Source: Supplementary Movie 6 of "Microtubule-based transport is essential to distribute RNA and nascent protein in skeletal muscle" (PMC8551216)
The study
The authors ask how RNAs are distributed inside large, multinucleated muscle cells, using fixed mouse muscle fibres, live cultured muscle cells and computer simulation.

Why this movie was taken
It shows close-up examples of individual RNA particles, chosen to represent the motion categories into which the authors sorted their tracks. The cells are live, differentiated mouse C2C12 myotubes with no drug treatment to disrupt the cytoskeleton. They express an inducible reporter RNA (Kdm5b coding sequence with 45 MS2 hairpins), bound by MCP-HaloTag stained with the dye JF646. Imaging was widefield, 100x objective, continuous, with 100-500 ms exposures. In the frames seen, the particle appears dark on a light background. The same field is shown twice: left, image alone; right, with the particle's track drawn as a line. Several clips appear to be joined, so the clock (apparently min:s) probably restarts; the last clip ends at 00:53. Scale bars 0.5 µm.

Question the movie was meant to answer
How does an individual RNA particle move over time in a live myotube, and how does this differ between particles?

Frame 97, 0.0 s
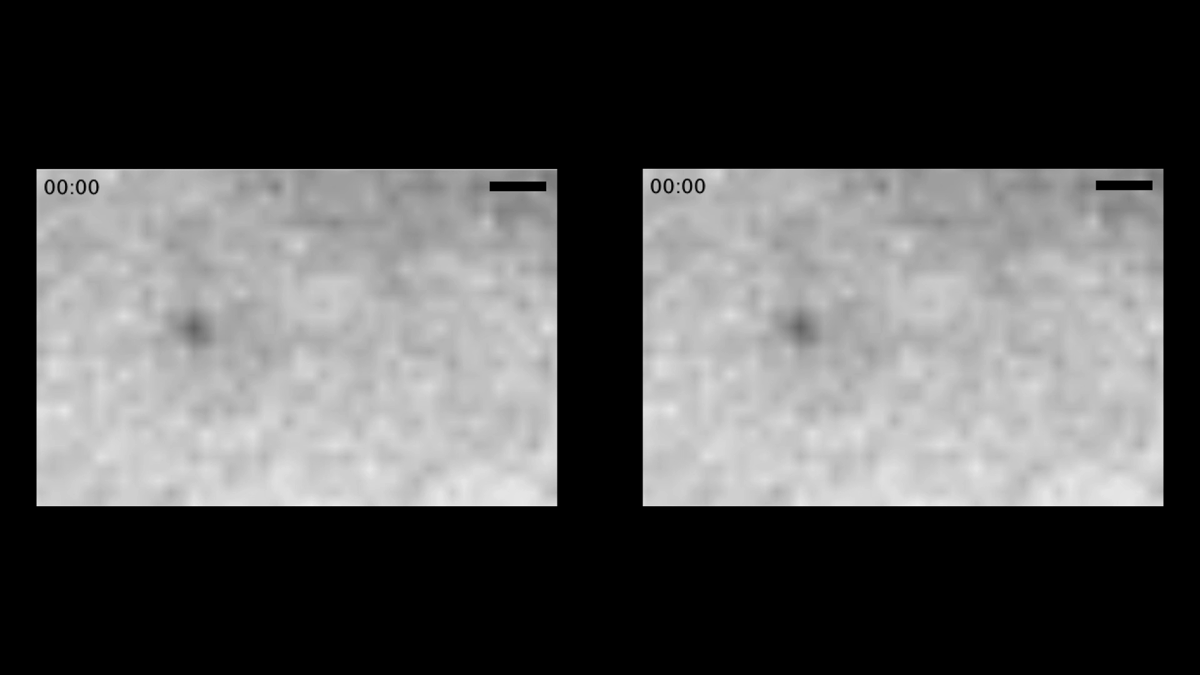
A myotube is one very large cell, built from many fused myoblasts, that must spread RNA from its many nuclei through a cytoplasm crowded with sarcomeric filaments, mitochondria and ER. Exported mRNA travels as a ribonucleoprotein particle packed with bound proteins, often with ribosomes. In other cells such particles diffuse, stall when tethered or caged by surrounding structures, or ride motors in directed runs: kinesin and dynein along microtubules, myosins along actin. Diffusion of something this bulky should be slow in so dense a cytoplasm, so motors could matter greatly for dispersal over long distances. The opening title says the authors class this first particle as directed, "processive"; with the cytoskeleton intact, its path should show whether it makes the straight, persistent run that the name implies, or instead jitters or wanders.

At the start, one reporter particle stands out in the cytoplasm as a compact spot, because the 45 MS2 hairpins gather many JF646-labelled MCP-HaloTag molecules onto the RNA. Similar spots are several times rarer in the authors' control myotubes that carry MCP-HaloTag without the reporter, which supports reading it as RNA. Its width of roughly 0.3-0.4 µm is close to the optical blur, so it does not give the RNA's true size, and one RNA cannot be told from a small cluster. The mottled surroundings are probably unbound MCP, out-of-focus light and noise. The particle has no track yet, so whether it is free, tethered or motor-bound is still open.

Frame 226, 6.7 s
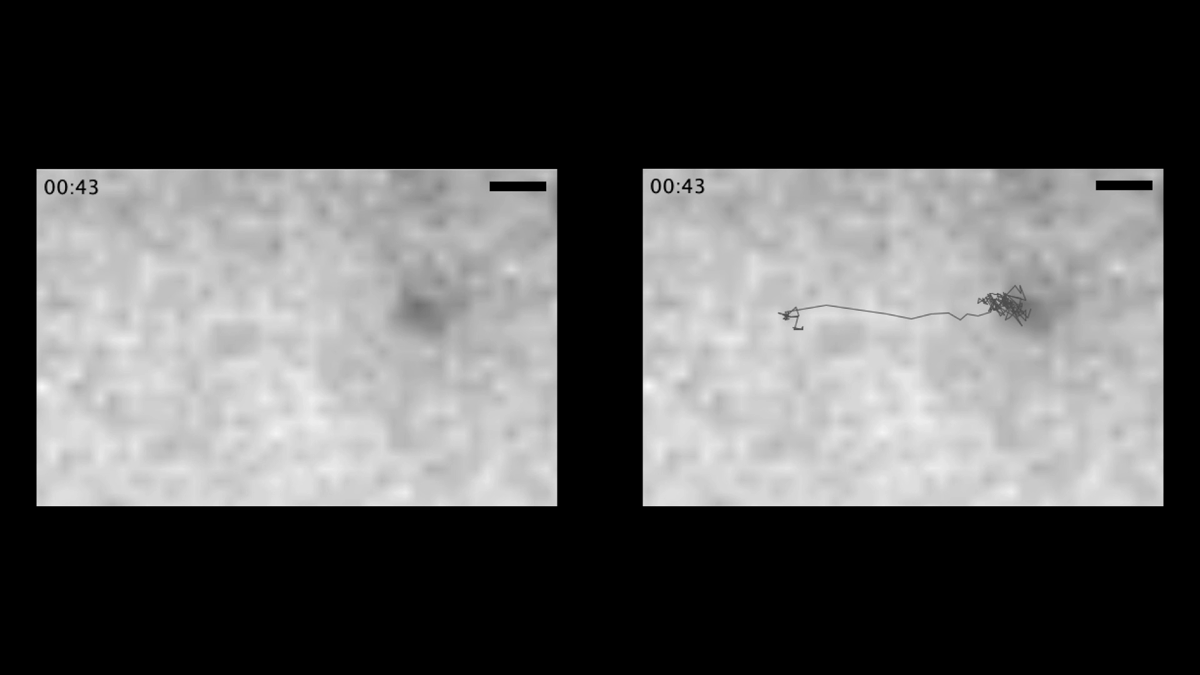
The RNA particle switches behaviour: after about 6 s of jitter and slight backward drift in place, it makes one nearly straight run, then stays confined where it stops. The run lasts only about 3 s, from 00:06 to 00:09, and carries it about 1.9 µm with no reversal, so it averages roughly 0.7 µm/s. It is fastest at the start, about 1.3 µm/s, and then slows to a stop. Such speed and persistence are hard to get from diffusion of a bulky particle, which would keep turning back. A motor pulling it along a filament is the likeliest explanation, probably kinesin or dynein on a microtubule: mRNAs moving directionally toward centrosomes in other cells travel at 0.5-1 µm/s (PMC7921559). Neither motor nor filament is labelled here. In the authors' wider view of the same myotube the run lies roughly along the cell's long axis while neighbouring particles stay put, so drift of the whole cell cannot explain it, though a very local flow could.

From 00:09 to 00:43 the particle retraces a patch of roughly 0.4 µm, as if the motor had detached and left it caged or tethered. The patch widens until about 00:34, mainly because the particle shifts between neighbouring resting spots, and much of its fast jitter is probably tracking error on a faint, blurred spot.

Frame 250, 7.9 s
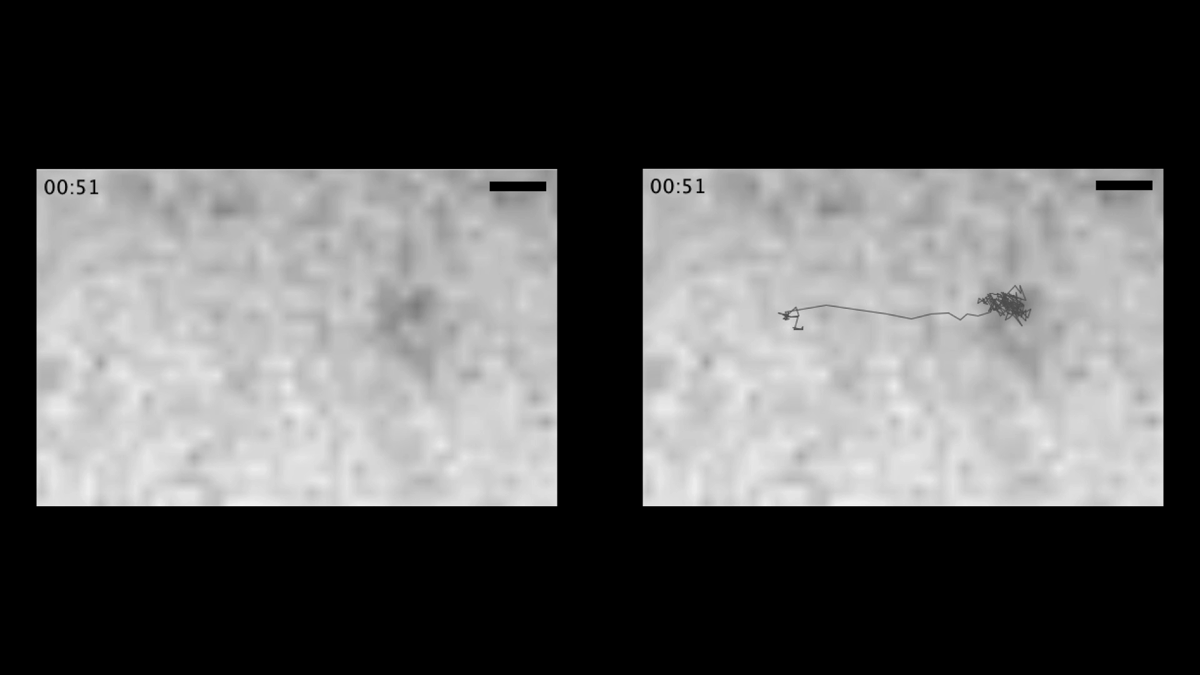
The RNA particle remains trapped where its run ended. From 00:43 to 00:51 the track keeps folding over the same patch, which becomes denser but stays about 0.4-0.5 µm across, with no second run and no return along the old path. The explored area has stopped growing, as expected for a fixed boundary or a short tether.

In fibroblasts, β-actin mRNA moves at apparent diffusion coefficients of about 0.1 and 0.4 µm²/s (PMC4764586), so even at the lower value a free particle should have spread nearly 2 µm in 8 s. This one is therefore probably held, perhaps by dense filaments or organelles, by anchoring to the cytoskeleton or ER, or by a motor that is bound but stalled. The movie cannot separate these.

The reporter signal is faint and changes shape between frames, probably from bleaching, defocus and noise, so I would not read its brief elongation as the RNA splitting.

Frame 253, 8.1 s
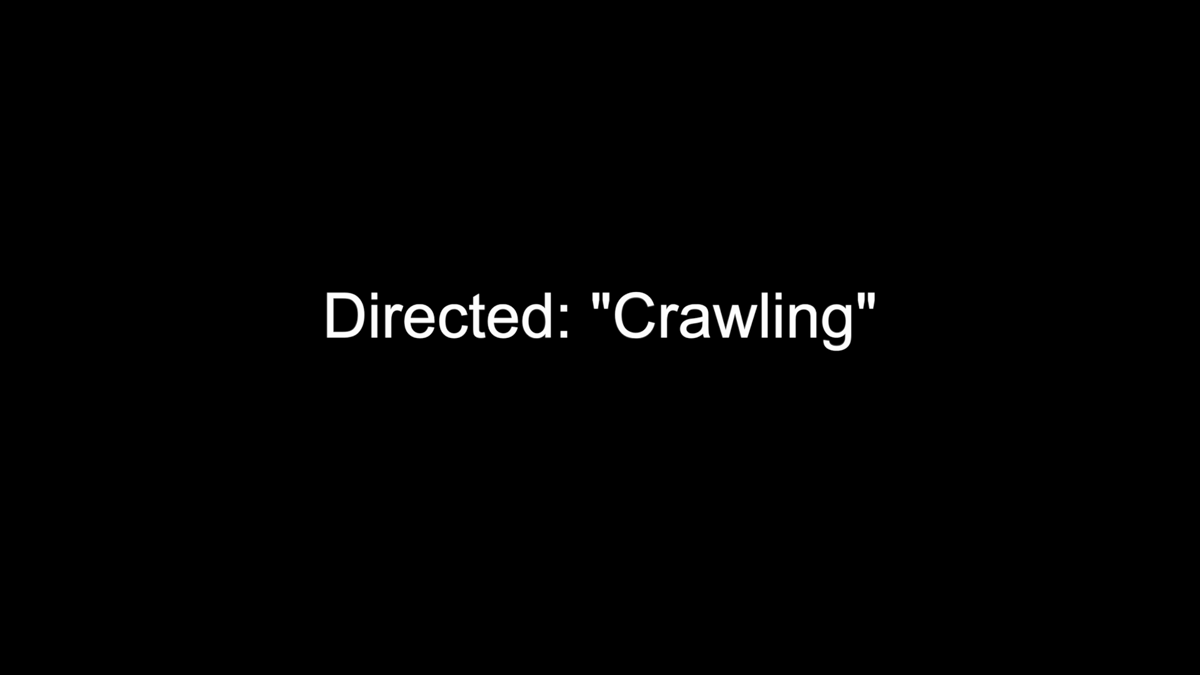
The RNA particle ends its record still held where its run stopped: at 00:52 the track has not left the patch, and there is no second run. Its reporter signal has sunk almost into the background, but with frame-to-frame flicker this strong I would not read that as RNA decay or escape; bleaching or a slip out of focus is likelier. This one RNA therefore combined a brief directed run with a much longer period of confinement.

The movie now moves to a category the authors call directed "crawling", with no particle shown yet. The name suggests slower, more continuous progress than the first particle's long steps. Such motion could come from a motor that pauses often, opposing motors in a tug-of-war, or hitchhiking on a slowly moving organelle. Drift of the whole myotube could mimic it, so the test is whether the particle advances while its surroundings stay put.

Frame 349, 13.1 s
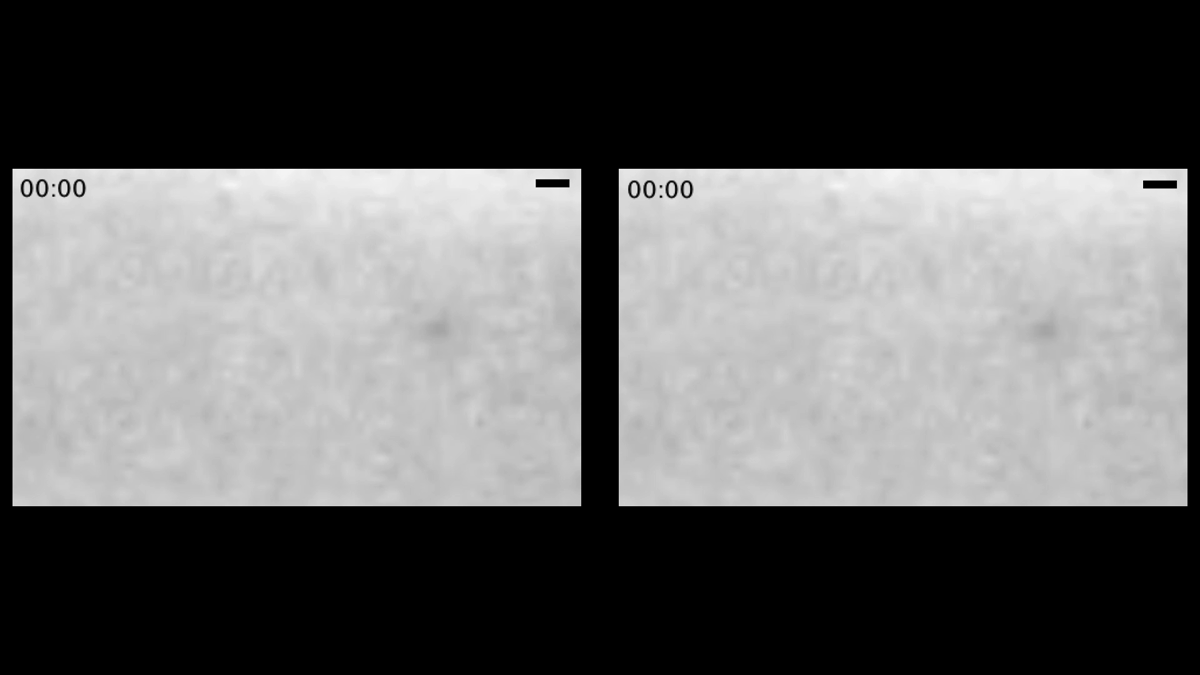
A second RNA particle now appears at 00:00 of a new clip, presumably the "crawling" example. It is a faint, diffuse spot about 0.4-0.5 µm across, alone in a stretch of cytoplasm roughly 8 µm wide. With no track drawn, its behaviour is still unknown. The blur probably reflects defocus and weak JF646 signal, so it tells us neither the size nor the RNA content of the particle.

The background reporter signal falls off toward one side of the field, perhaps because the myotube thins there and holds less unbound MCP-HaloTag, though uneven illumination could do the same.

The first particle averaged about 0.7 µm/s during its run and then jittered within about 0.4-0.5 µm. For crawling to be real transport, this particle must advance well beyond such a patch, in one sustained direction. In other cells, mRNAs in directed motion travel at 0.5-1 µm/s (PMC7921559), which the first particle matched, so a much slower advance here would point to frequent pauses, opposing motors or heavy drag.

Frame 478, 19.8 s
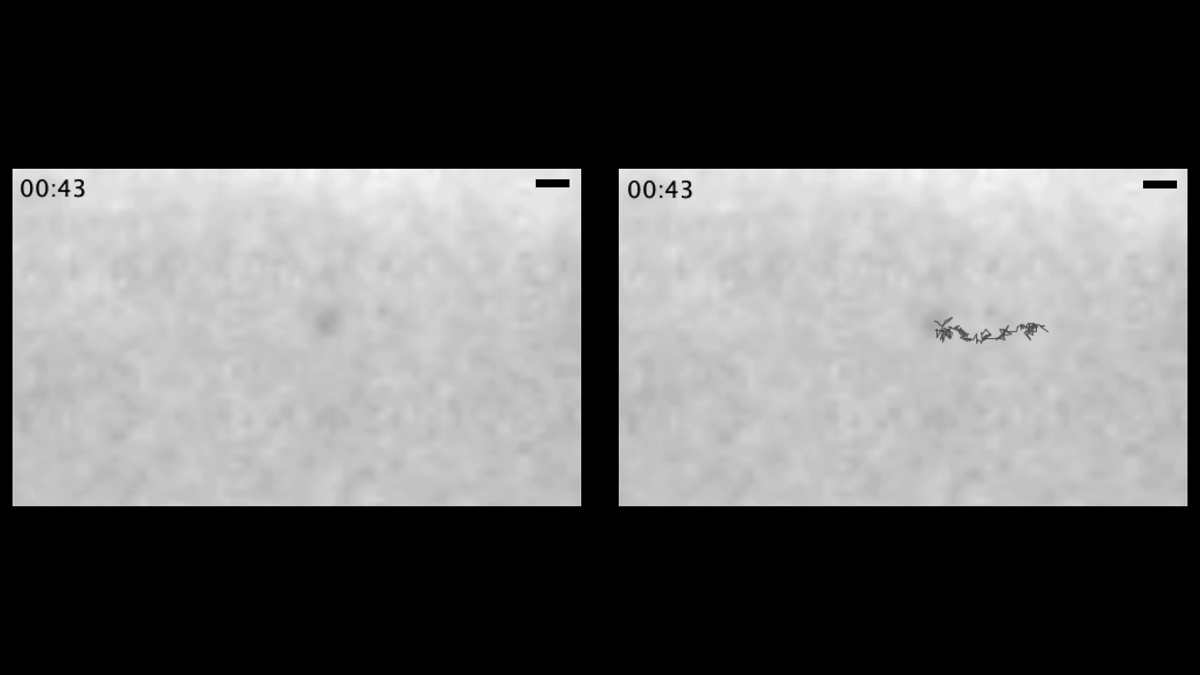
The second RNA particle creeps forward in one sustained direction, covering about 1.6 µm in 43 s. It first jitters near its start until about 00:07, then advances unevenly through tight clusters of back-and-forth steps joined by short forward moves. After about 00:34 it gains little ground and jitters over a wider patch. Its average of about 0.04 µm/s is more than fifteen times slower than the first particle's run, so this is a different mode of movement and not a slightly slower version of the same one.

Diffusion at about 0.02 µm²/s could carry it this far, but should also spread it sideways and send it back; instead it keeps to a gently curved corridor about 0.2-0.3 µm wide. A biased process along a filament is therefore likely, probably a motor that binds briefly and pauses often, opposing motors, or attachment to a slow organelle. Some small reversals must be tracking error on such a blurred spot. Slow cytoplasmic or myotube drift remains possible, because the surroundings offer no clear landmark.

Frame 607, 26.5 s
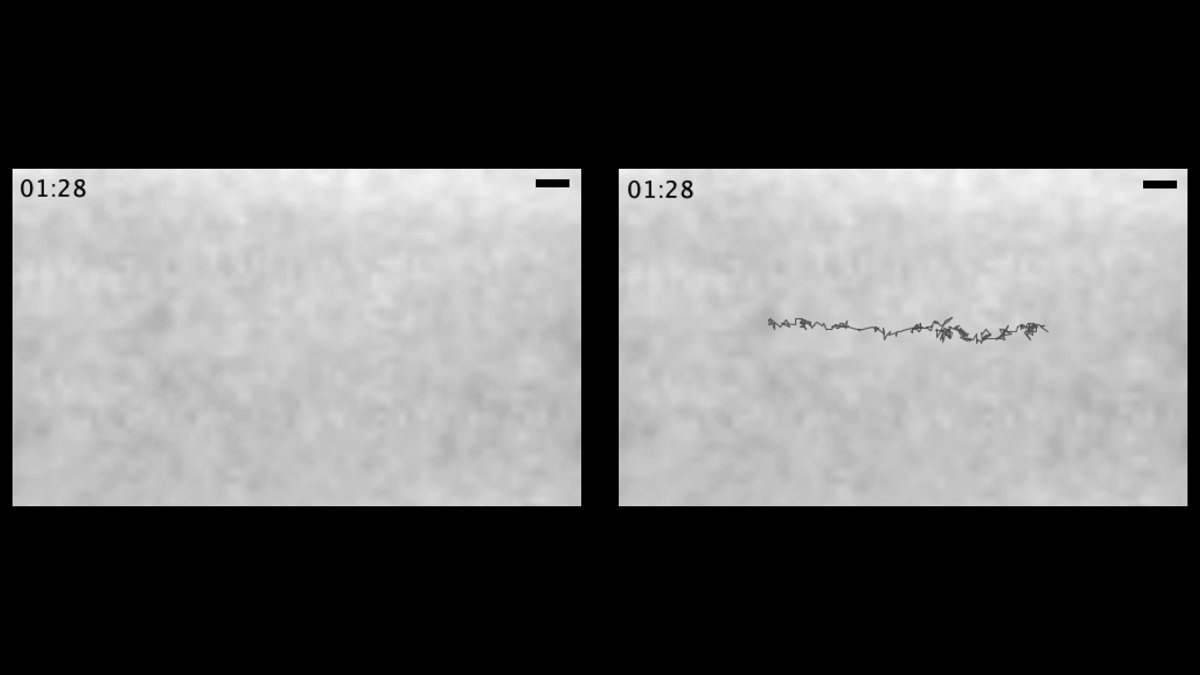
The second RNA particle keeps moving in the same direction in bursts separated by pauses, so the earlier jitter was a pause and not the end of its transport. It edges forward from 00:43, nearly stops again from about 00:48 to 00:54 while its signal fades, then makes its longest advance, about 1.7 µm from 00:54 to 01:12, at roughly 0.09 µm/s. It stalls until about 01:20 and then creeps on. The interval adds about 2.6 µm (0.055 µm/s on average), and the newer path has longer forward steps and fewer folds.

Over 88 s it has gone about 4.2 µm within a corridor only about 0.3 µm wide, and apart from jitter it never backs up. Its mean squared displacement grows almost as the square of time, as for steady progress, whereas diffusion would give a straight-line rise and spread it sideways by micrometres. This strengthens the case for guidance along a filament. Restarting in the same direction suggests it stays attached or rebinds the same filament, probably through few or intermittently engaged motors, or on a slow organelle. Stop-and-go progress makes steady drift less likely, and other undrugged myotubes in the authors' wider views hardly drift, but local flow remains possible.

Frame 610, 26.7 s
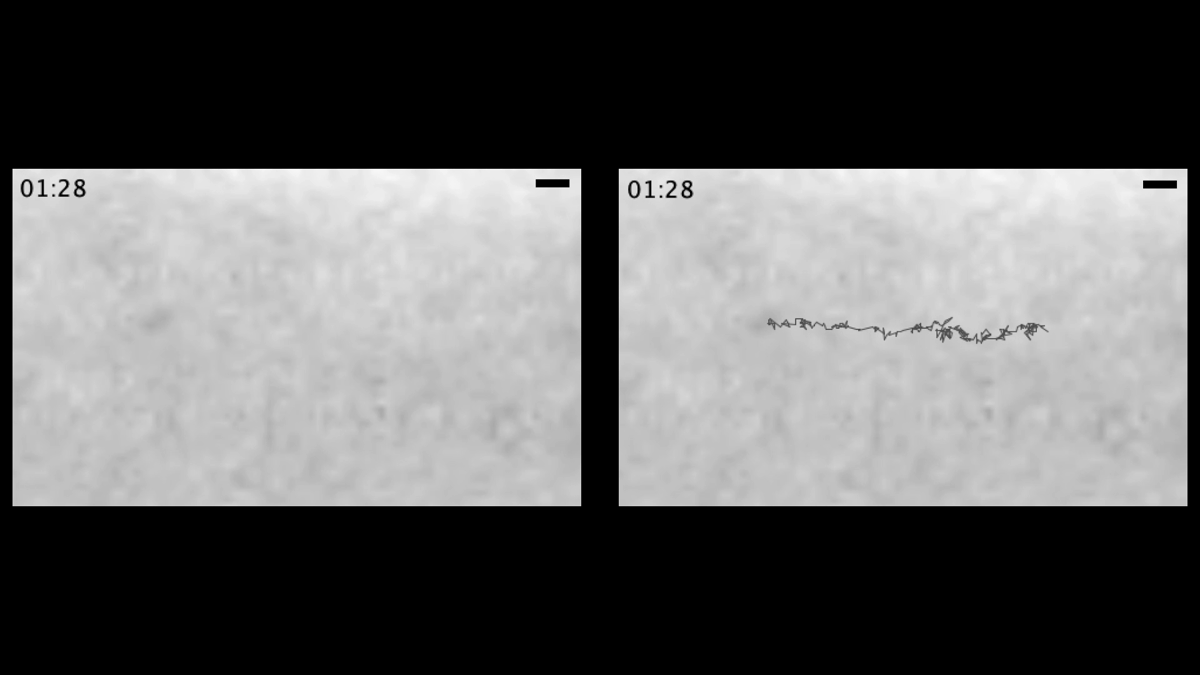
The second RNA particle does not measurably move here: the clock still reads 01:28, and its faint spot remains at the leading end of an unchanged track. At its recent average of about 0.055 µm/s, it would gain only a few hundredths of a micrometre in the fraction of a second that has passed, well below the optical blur, so this says nothing about whether it has paused.

The cytoplasmic mottling around it, however, rearranges almost completely while the particle's spot persists. Organelles or filaments would not reshuffle that fast, and unbound MCP-HaloTag should diffuse too quickly to form such patches, so most of this texture is probably noise rather than cell structure. That makes the spot more credible as a real RNA particle, but also means the mottling cannot serve as a landmark for ruling out slow drift of the myotube. The stop-and-go advance remains the better argument for motor-driven or organelle-linked transport.

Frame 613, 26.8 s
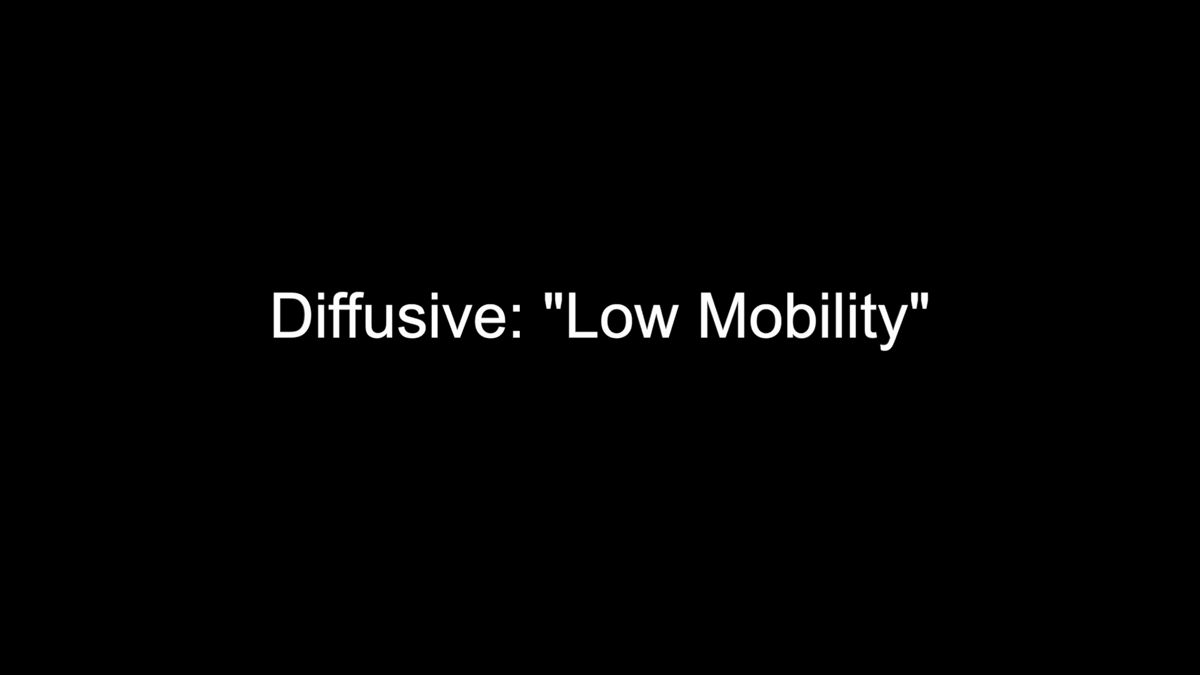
The second RNA particle ends its record at 01:29 still at the leading end of its path, having never gone back along it. Its reporter signal is barely above background, so the end of the track marks the end of observation, not the end of transport or loss of the RNA.

The movie now turns to particles the authors class as diffusive with "low mobility", with none shown yet. The name implies an RNA with no sustained direction and little net displacement. Such slow motion could come from crowding around a bulky, perhaps ribosome-loaded particle, caging between filaments or organelles, or tethering to the cytoskeleton or ER. True slow diffusion should keep widening the explored area, roughly as the square root of time, whereas a cage or tether should level off, as the first particle did after its run. At about 0.001 µm²/s, free diffusion would give only some 0.45 µm in 50 s, so a short clip with tracking error may not separate them.

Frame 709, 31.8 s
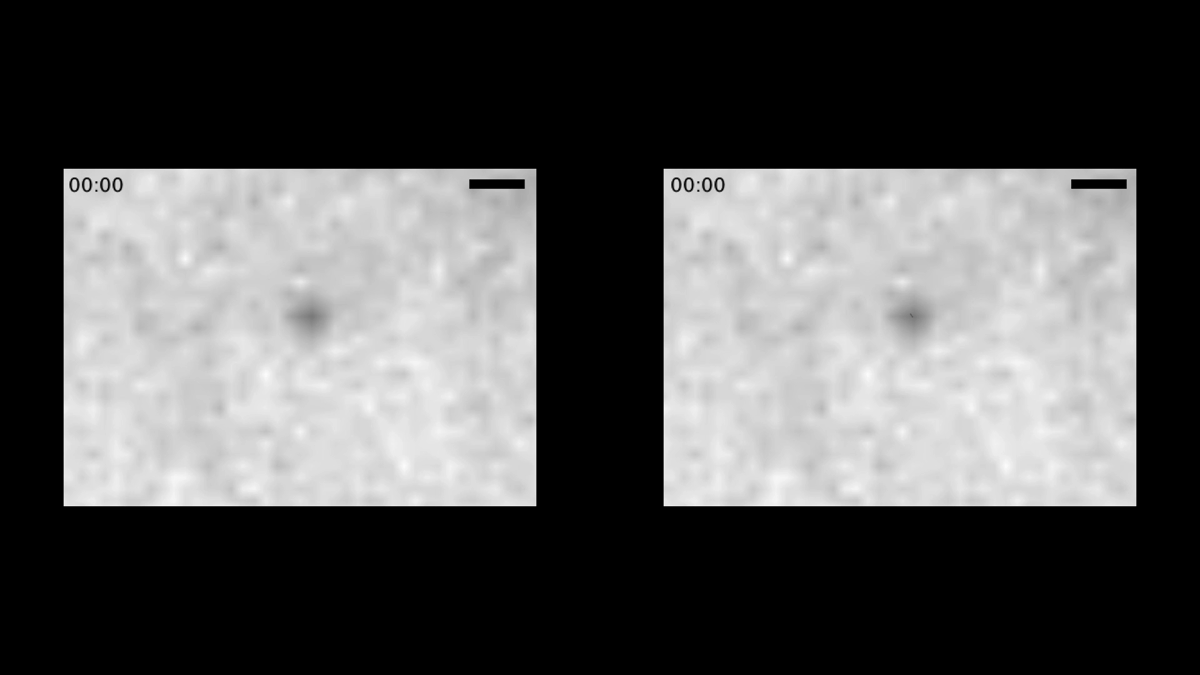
A third RNA particle now appears at 00:00 of a new clip, presumably the "low mobility" example. It is a compact spot roughly 0.35-0.4 µm across, alone in a stretch of cytoplasm about 4 µm wide, and its track is still only a point, so its motion cannot yet be judged.

The spot is sharper and stands out better than the crawling particle did. A particle diffusing at 0.1 µm²/s would smear over about 0.2-0.45 µm during a 100-500 ms exposure, whereas one held in place would keep its light together, so the compact spot fits slow motion. Better focus, less bleaching or more bound MCP-HaloTag would also sharpen it, so this is only a hint, and it does not show that the particle carries more RNA.

The strong signal should reduce localization error, making any small jitter more trustworthy. The test is whether the explored patch keeps widening, as in slow diffusion, or levels off, as in caging or tethering.

